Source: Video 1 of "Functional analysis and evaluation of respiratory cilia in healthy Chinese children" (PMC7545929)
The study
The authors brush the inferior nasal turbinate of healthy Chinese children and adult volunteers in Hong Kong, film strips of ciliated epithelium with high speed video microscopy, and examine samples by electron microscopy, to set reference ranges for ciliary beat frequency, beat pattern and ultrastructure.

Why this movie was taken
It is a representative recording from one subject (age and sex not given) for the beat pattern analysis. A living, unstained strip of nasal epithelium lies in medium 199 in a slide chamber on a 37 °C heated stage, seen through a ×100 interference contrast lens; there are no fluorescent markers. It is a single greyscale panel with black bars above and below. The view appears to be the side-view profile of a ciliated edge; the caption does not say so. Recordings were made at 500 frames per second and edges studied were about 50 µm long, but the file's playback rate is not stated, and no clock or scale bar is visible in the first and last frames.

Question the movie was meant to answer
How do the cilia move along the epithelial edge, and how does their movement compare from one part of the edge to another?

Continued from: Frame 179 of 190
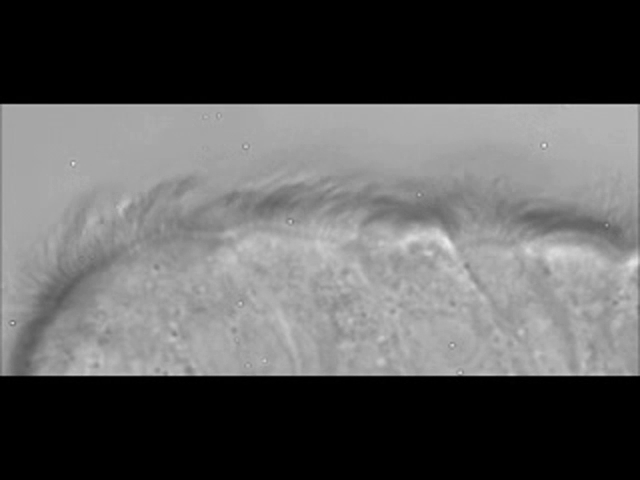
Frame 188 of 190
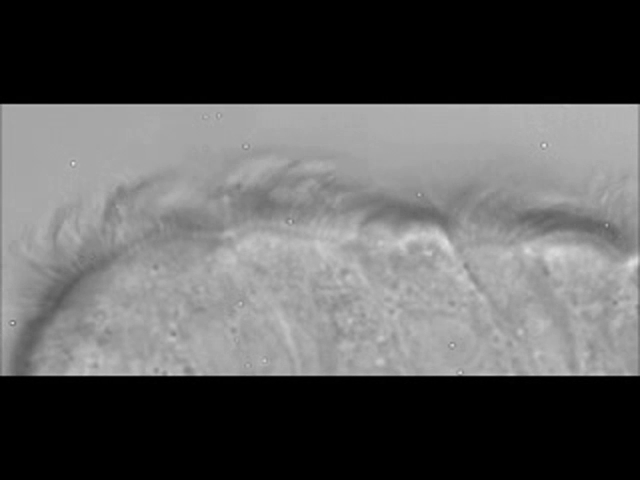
The metachronal wave advances along the upper shoulder while the stretch between shoulder and dome begins another recovery. The dome-side arcs stay low until about frame 183, then lift into a high, rounded bundle, their tips still trailing domeward. On the upper shoulder, the domeward-leaning cilia gather into a narrow hook whose steep front shifts steadily down the curve, leaving a widening gap behind it. Successive cilia probably join the stroke while those behind recover, though the same shafts starting recovery could also move the front. Because the hook forms over several frames, the abrupt step at frame 148 was probably uneven image updating. Farther down, shafts separate and splay outward, while beyond the dome, short, upright shafts bend into arcs pointing away from the shoulder.

Similar hooks at frames 64, 105, 147 and 188 give three cycles in about 124 frames: roughly 12 Hz at the recording rate. The readable stretches thus share one rhythm at staggered phases; the dome and outermost shoulder remain uncertain.

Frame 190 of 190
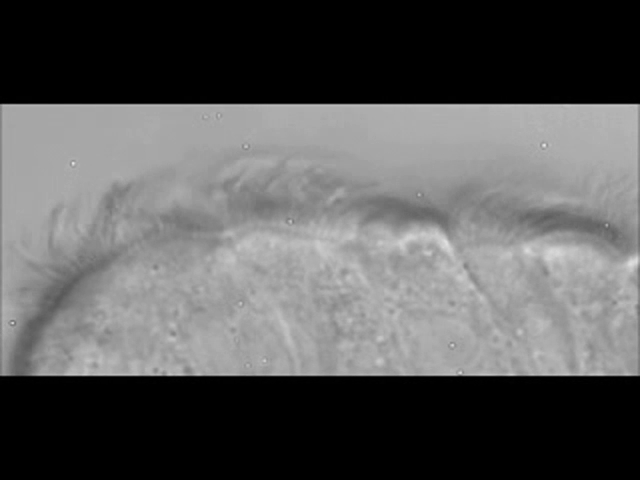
The cilia between shoulder and dome are still in recovery when the recording ends. Over 4 ms at the recording rate, their shafts keep their domeward slant, but the tips of the most distinct ones draw steadily back toward the shoulder, and the bundle's shoulder-side edge becomes better defined. Axonemal bending is probably returning these cilia slowly to the cocked position.

On the upper shoulder, the hook's domeward tips shorten and its shafts stand steeper. This favours early recovery over a continuing stroke, so at frames 148 and 188 I may have placed the stroke too late there. Farther down, separate curved shafts stand out more clearly. Cilia over and beyond the dome barely change.

Across the movie, the readable stretches repeat a similar beat at about 12 Hz, offset in phase along the edge. This fits a metachronal wave, probably antiplectic, but the dome and outermost shoulder are too blurred to compare.

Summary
Nasal epithelial cells clear mucus by beating apical cilia: dynein-driven sliding bends each axoneme through a stroke and a recovery. Here ciliary bundles pass repeatedly through the same postures, while the cells beneath shift as one body by no more than a few percent of the ciliary height. Times assume that file frames match the 500-per-second recording, giving about 380 ms in total.

Between shoulder and dome, cilia swing domeward over roughly 12–20 ms (frames 85–92, 161–173), hold low for about 20 ms (93–104, 134–143), then return shoulderward over about 30–35 ms (105–121, 145–160), lifting first and ending short or leaning shoulderward. The swing is probably the effective stroke and the return recovery, although no single cilium was followed through a cycle. Shoulder cilia repeat the sequence later. Postures recur every 38–43 frames, about 12–13 Hz. From dome to shoulder the wave moves shoulderward, opposite to the probable stroke, so it is probably antiplectic there. Beyond the dome this direction is not seen; the phase pattern, if anything, runs the other way. Fluid coupling could maintain the delays; the movie doesn't test this.

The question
The movie answers this partly. Cilia beat back and forth along a roughly shared axis, and the readable stretches use similar postures at similar frequency but different phases. At frame 85, shoulder cilia stand tall while their dome-side neighbours are short and cocked; at frame 139, those neighbours lie stretched over the dome and the shoulder has reached the short posture. Frame 190 shows the dome-side bundle lifting again. Beyond the dome, bundles also swing away from the shoulder, with a phase offset (frames 55–64, 139–148, 176). The beat is near 12 Hz on the shoulder and beyond the dome and slightly nearer 13 Hz between them, a difference too small to trust in under five cycles. Over the dome and on the outermost shoulder, shafts are too blurred to compare. Uneven frame updates limit stroke speed and amplitude.

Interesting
1. Cilia stay low after the domeward swing (frames 93–104, 134–143, 175–183). This could be a rest or slow early recovery. A sideways sweep out of view is less likely, because human respiratory cilia were found to beat forwards and backwards in one plane (PMC3555703). Confidence in the hold is moderate, in its cause low. Tracking single tips from the side and from above would separate these.

2. Bundles beyond the dome turn about 24–31 ms after those nearer the shoulder, roughly a third of a cycle, with the delay slightly longer in the second half. A wave arriving there two-thirds of a cycle earlier would look the same. Fluid coupling could hold such an offset across cells, or similar intrinsic rates could merely preserve it briefly; the small drift slightly favours the latter. Confidence is moderate for the offset, low for its cause. Longer recordings, phase maps and altered medium viscosity would test it.

3. Cilia within one stretch converge at frame 161, those nearest the dome cocked while their neighbours still slant domeward. In simulations, antiplectic cilia crowd in recovery and spread in the stroke, which improves pumping (PMC5845650). Waves in intact tracheae of six species ran with mucus transport instead (PMC8827335), so the pattern here needs confirming. Confidence is low to moderate, because shafts overlap. Uncompressed kymographs with tracer beads could confirm wave direction, stroke direction and flow.

